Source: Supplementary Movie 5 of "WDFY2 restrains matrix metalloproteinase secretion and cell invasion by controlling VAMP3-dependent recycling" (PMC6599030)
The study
The authors ask what WDFY2, a protein with a lipid-binding FYVE domain, does in the endocytic pathway of cultured human cells, mainly hTERT-RPE1, and whether it has a role in membrane recycling. VAMP3 is a v-SNARE, a membrane protein that helps vesicles fuse with their target membrane, and is known from recycling endosomes.

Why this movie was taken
To follow WDFY2 and VAMP3 together over time in a living cell. Green is GFP-WDFY2; red is VAMP3 tagged with PA-mCherry, which becomes fluorescent only after photoactivation; yellow is where the two colours overlap. The authors photoactivated individual endosomes, and the movie follows that step. No drug or knockout is mentioned. The cell line is not named for this movie but is probably hTERT-RPE1. Single panel, deconvolved widefield images, one per second, printed clock 0 to 26 s. No scale bar is given for the movie.

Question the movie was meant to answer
Where are WDFY2 and VAMP3 relative to each other on endosomes, and how do their positions and shapes change over time?

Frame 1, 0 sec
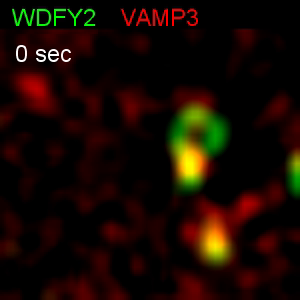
The system is an endosome sorting its membrane: cargo to be kept stays in the vacuole, while cargo to be recycled is gathered into buds or tubules that leave as carriers. From other work, FYVE domains bind PtdIns3P on the cytosolic face of endosomes, so WDFY2 can exchange with the cytosol. VAMP3 spans the membrane and must travel within it or in carriers, which later use it to fuse with their target. Photoactivating VAMP3 on single endosomes therefore asks whether it shares a subdomain with WDFY2 and where that membrane goes.

At the start, WDFY2 outlines the limiting membrane of one vacuolar endosome as a ring around a dim lumen. VAMP3 is not spread evenly around it: it concentrates with WDFY2 in a patch at one pole, with a WDFY2-rich tip extending just beyond. This is probably a bud or short tubule, though a small docked endosome would look the same at this resolution. A neighbouring elongated endosome also carries both proteins, with WDFY2 stronger at one end and VAMP3 at the other. Fainter VAMP3 structures without WDFY2 lie around them, perhaps other VAMP3 carriers, though the weakest may be background. VAMP3 already fluoresces, so some activation has occurred; one frame cannot show movement.

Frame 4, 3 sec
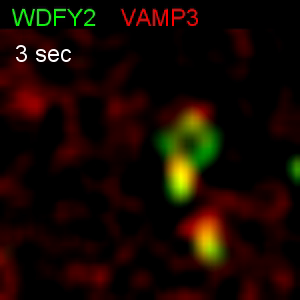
The endosome holds its polarity: VAMP3 stays concentrated with WDFY2 at the same pole of the vacuole throughout, while the rest of the WDFY2-lined membrane carries much less. VAMP3 can diffuse in the membrane, so a patch that persists for seconds suggests that something retains it, perhaps membrane curvature or a sorting coat. The patch shifts together with the vacuole, which favours a bud or short tubule, although a tethered endosome could do the same. By 3 s it stands out from the ring as a narrower finger, with WDFY2 and VAMP3 overlapping along most of it; it was most compact at 2 s but similarly long at 0 s, so this is flexing rather than clear growth, and nothing has detached.

A weaker VAMP3 cap also persists at the opposite pole. The neighbouring endosome keeps VAMP3 toward the vacuole and WDFY2 at its far end. The VAMP3-only spot beside it lasts until 2 s, faintly joined to the neighbour's VAMP3 side, and is then lost as a distinct spot. It may have been the swollen end of an extension from that endosome, or a separate carrier that moved away or left focus. VAMP3 shows no sudden brightening that would mark a new activation.

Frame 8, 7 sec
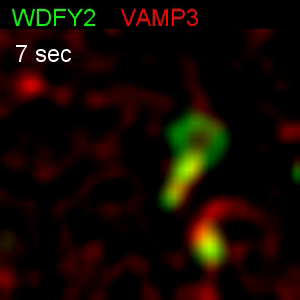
The vacuole now carries a clear tubule, which makes a bud or tubule more likely than a docked endosome, although a tightly tethered one is not excluded. Most of the lengthening comes by 4 s; afterwards the tubule mainly tilts and narrows, and at 5–6 s the vacuole tapers into its base, as if the membrane were under tension, perhaps from a motor pulling along a microtubule. The two proteins are not perfectly matched along it: at 5 s VAMP3 peaks between a WDFY2-rich tip and base, yet by 7 s both line most of its length. This fits VAMP3 redistributing within continuous membrane, though sequential capture of the two channels could exaggerate the offset. No carrier has detached.

The opposite VAMP3 cap weakens, leaving a faint, intermittent strand there. The neighbouring endosome shows a curved VAMP3 extension lacking visible WDFY2 at 4 s and again, longer, at 7 s, but it is short in between. It may extend and retract, or swing through focus. WDFY2 therefore marks only part of the VAMP3 membrane.

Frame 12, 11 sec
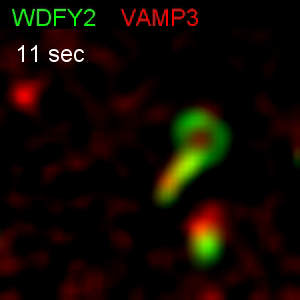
The vacuole is holding its tubule rather than releasing it. The tubule stays attached and similar in length through 11 s, so any scission machinery has not acted, or not succeeded. At 8 s VAMP3 gathers into two maxima, at the base and farther out, with a slight waist between them, but by 9 s the gap has filled in; this looks like cargo shifting along continuous membrane, not fission. VAMP3 thins at the tip at 10 s and is back there at 11 s, so the WDFY2-rich tip is not a stable domain. The vacuole is briefly pulled out of round at 9 s and has largely recovered by 10–11 s, perhaps as tension at the tubule base rises and eases.

The neighbouring endosome loses most of its VAMP3 extension by 8 s, leaving a stub. It may have retracted, left focus or broken off, but no departing carrier can be followed. By 11 s VAMP3 caps the side facing the tubule and WDFY2 the far side, with little overlap: two domains of one endosome, or two touching compartments.

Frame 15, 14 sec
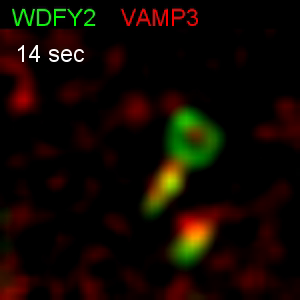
The tubule starts to be drawn out as its junction with the vacuole narrows, the first change here that could precede scission. Through 13 s its length is steady and its base merges broadly into the vacuole. At 14 s it is about a fifth longer, WDFY2 lines a nearly complete ring across the vacuole's side of the junction, and the connection shrinks to a slim neck where WDFY2 is weak but VAMP3 reaches the ring. Stretching by a motor would explain the lengthening and thinning together, as would a scission machinery not labelled here combined with pulling; a tilt of the tubule into the focal plane could mimic part of it. The tubule still touches the vacuole, so separation is not shown. VAMP3 had thinned toward the tip at 13 s and partly returns at 14 s, again consistent with cargo shifting along the tubule.

In the neighbouring endosome, VAMP3 spreads into the WDFY2 region at 12 s and the two still overlap at 14 s, favouring one endosome with exchanging domains over two touching compartments. It moves and turns abruptly between 13 and 14 s. Its VAMP3 side projects a short spur at 12 s and a faint strand at 14 s, both lacking visible WDFY2.

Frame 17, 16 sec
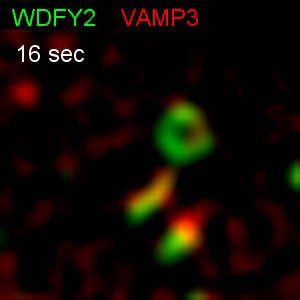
The tubule keeps being drawn out while its link to the vacuole thins to almost nothing. It grows from about one vacuole diameter at 14 s to about 1.3 by 16 s, and the neck has now stayed narrow over three consecutive seconds, so a one-frame tilt is less likely. At 15 s VAMP3 still bridges to the WDFY2 ring through a neck poor in WDFY2. By 16 s the VAMP3 signal there has also dimmed, while WDFY2 closes the vacuole's contour. A neck thinner than the resolution limit would look like this, but so would a fresh cut with the two membranes still side by side, because their blurred edges would overlap. The tubule moves with the vacuole, but the neighbouring endosome shifts with them too, so this does not prove attachment.

The tubule also bends at 16 s, perhaps because a motor pulls its outer part in a new direction. VAMP3, concentrated in the half nearer the vacuole at 15 s, spreads outward by 16 s, leaving a WDFY2-rich tip. The neighbouring endosome remains polarised, its VAMP3 side still forming a changing spur without visible WDFY2.

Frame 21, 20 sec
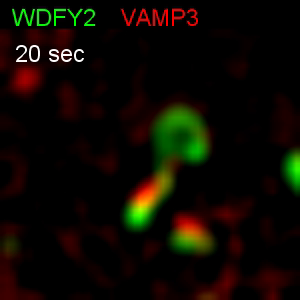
The tubule probably has not been cut. It extends to nearly 1.5 vacuole diameters at 17 s with its neck still as thin as at 16 s. Then at 18 s it shortens slightly, WDFY2 at the neck nearly doubles, VAMP3 reaches the vacuole again, and the vacuole, distorted while the tubule stretched, snaps into an almost perfect circle. That combination fits tension being released along a tubule that stayed joined by a very thin neck, although re-fusion after a cut is possible. By 20 s the vacuole tapers into the tubule as a WDFY2-lined funnel. Recycling cargo is known to leave through actin-rich endosomal tubules (PMC8265274), and actin could stabilise this one, but it is unlabelled here.

From 17 s WDFY2 strengthens in a rounded tip, with VAMP3 peaking behind it, most clearly at 18–19 s. In the same second the neighbouring endosome loses about a third of its WDFY2. Membrane may have passed between them, or one may have left focus as the other entered; no link is seen. The tip may hold more PtdIns3P or simply more membrane, or be a docked endosome.

The neighbouring endosome extends a VAMP3 spur at 18–19 s that is gone by 20 s. A faint VAMP3 spot then lies nearby, but it could be background, so carrier release is not established.

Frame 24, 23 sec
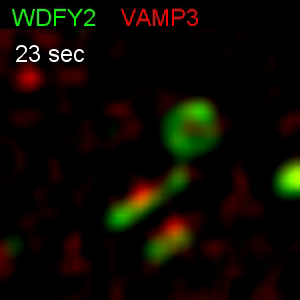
The tubule is stretched a second time while still apparently joined to the vacuole. It lengthens and swings outward mostly between 22 and 23 s, from about 1.5 to 1.7 vacuole diameters. Its junction narrows again to a faint WDFY2 link, and WDFY2 now also shows a slight waist farther out, setting off a small bulb at the tubule's base. This fits a motor pulling the outer end, but the link at the vacuole is as weak as at 16 s and may again be only a thin neck, so it does not show scission.

VAMP3 spreads toward the base at 21 s, then fades there, and by 23 s is mostly in the middle of the tubule, between WDFY2-rich base and tip. Its small sideways offset is not evidence of a separate domain: VAMP3 sits slightly to the same side of WDFY2 on most structures here, which a fixed misalignment of the channels could produce. The round WDFY2 tip becomes dimmer and elongated, making a separate docked endosome less likely.

The neighbouring endosome regrows its VAMP3 extension at 21–22 s through the region of the faint spot seen at 20 s, so that spot was probably part of the extension. By 23 s it is lost again, leaving only an ambiguous patch nearby.

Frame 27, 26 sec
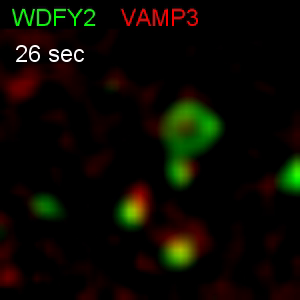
The tubule breaks up, giving the first convincing fission in the movie. Between 23 and 24 s its continuous WDFY2 signal resolves into three parts: a stub on the vacuole, a middle piece holding about two-thirds of the VAMP3 together with WDFY2, and an outer WDFY2 piece with little VAMP3. A faint WDFY2 trace still links the outer two at 24 s but is gone by 25 s. The outer piece then keeps moving away through 26 s, by about a third of a vacuole diameter each second, probably along a microtubule, while the middle piece stays nearly in place. The cuts thus fall along the stretched tubule, not at the neck that earlier notes watched: by 26 s a broad WDFY2 bridge joins stub and vacuole. Total WDFY2 barely changes as the pieces appear, so they most likely come from the tubule rather than from an arriving vesicle; an unresolved thread remains possible. Pulling may have helped, with or without an unlabelled scission machinery.

The middle piece is probably a VAMP3-enriched recycling carrier, though its fusion is not shown. The two proteins overlap on it, and the slight VAMP3 displacement at 26 s is within what channel misalignment could give. The neighbouring endosome becomes compact, with greater overlap.

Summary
An endosome sorts membrane by gathering recyclable cargo into tubules, which can detach as carriers. Here WDFY2 outlines a vacuolar endosome throughout, while VAMP3 concentrates with it at one pole (0–3 s). From 4 s that pole is a clear tubule, and both proteins line most of it by 7 s. The vacuole keeps this tubule for about 20 s, but the tubule is not static: between 13 and 17 s it lengthens by well over half while its neck thins almost to nothing. At 18 s the neck thickens again and the vacuole rounds up, so the tubule was probably stretched and relaxed without being cut. VAMP3 shifts along the tubule while WDFY2 builds up at the tip (17–20 s). A second stretch at 22–23 s, probably by a motor, ends in breakup at 23–25 s. A stub stays on the vacuole, a middle piece carries most of the VAMP3 with WDFY2, and an outer WDFY2 piece with little VAMP3 moves away by 26 s. The middle piece is probably a recycling carrier, but its fusion is not seen; VAMP3 is known to leave macropinosomes of RPE-1 cells through tubules (PMC8325962). A neighbouring endosome stays polarised for most of the movie and repeatedly shows VAMP3 extensions without visible WDFY2.

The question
The movie answers the question clearly for this endosome, but only partly in general. WDFY2 and VAMP3 share the tubule without matching exactly: WDFY2 covers the vacuole and tubule, whereas VAMP3 is mainly in the tubule (0, 7 and 14 s). Their peaks shift, and at 18–19 s VAMP3 clearly lies behind a WDFY2-rich tip. The shared membrane changes from a compact patch to a tubule and then to separate pieces (23–26 s), with both proteins on the middle one. Fine offsets are uncertain, because VAMP3 is displaced to the same side on most structures, as a fixed misalignment of the channels would produce. VAMP3 fluorescence also fades by about half while WDFY2 stays steady; this probably reflects bleaching of the photoactivated pool, so dimming alone does not show VAMP3 leaving. One endosome with one breakup cannot show how typical this is, and without perturbation the movie cannot show whether WDFY2 controls VAMP3 sorting or recycling.

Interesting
1. The tubule yields pieces of different composition: VAMP3-rich in the middle, VAMP3-poor at the outer end (24–26 s). One tubule may make carriers with different fates. I am moderately sure of the difference but unsure of its meaning. Simultaneous two-channel imaging of many breakups, with cargo and fusion reporters, would test it.

2. The tubule is stretched twice: the first time its neck thins and recovers, the second time it breaks farther out. In a reconstituted system, motors can cut membrane tubes by pulling when a protein scaffold resists lipid flow (PMC5576516), and in other cells ER contacts mark where endosome buds divide (PMC9274145). I am fairly sure of the order of events, but not of the cause. Labelling ER, actin, dynamin and microtubules, then acutely inhibiting motors or dynamin, would test it; electron microscopy of fixed cells could reveal thin links.

3. The neighbouring endosome shows VAMP3 extensions lacking visible WDFY2 (7 and 14 s), too long to be explained by channel misalignment at 7 s. These may be PtdIns3P-poor membrane or a second VAMP3 route, but focus changes or weak signal could mislead. My confidence is low to moderate. Fast volumetric imaging with a PtdIns3P probe and another membrane marker would test it.

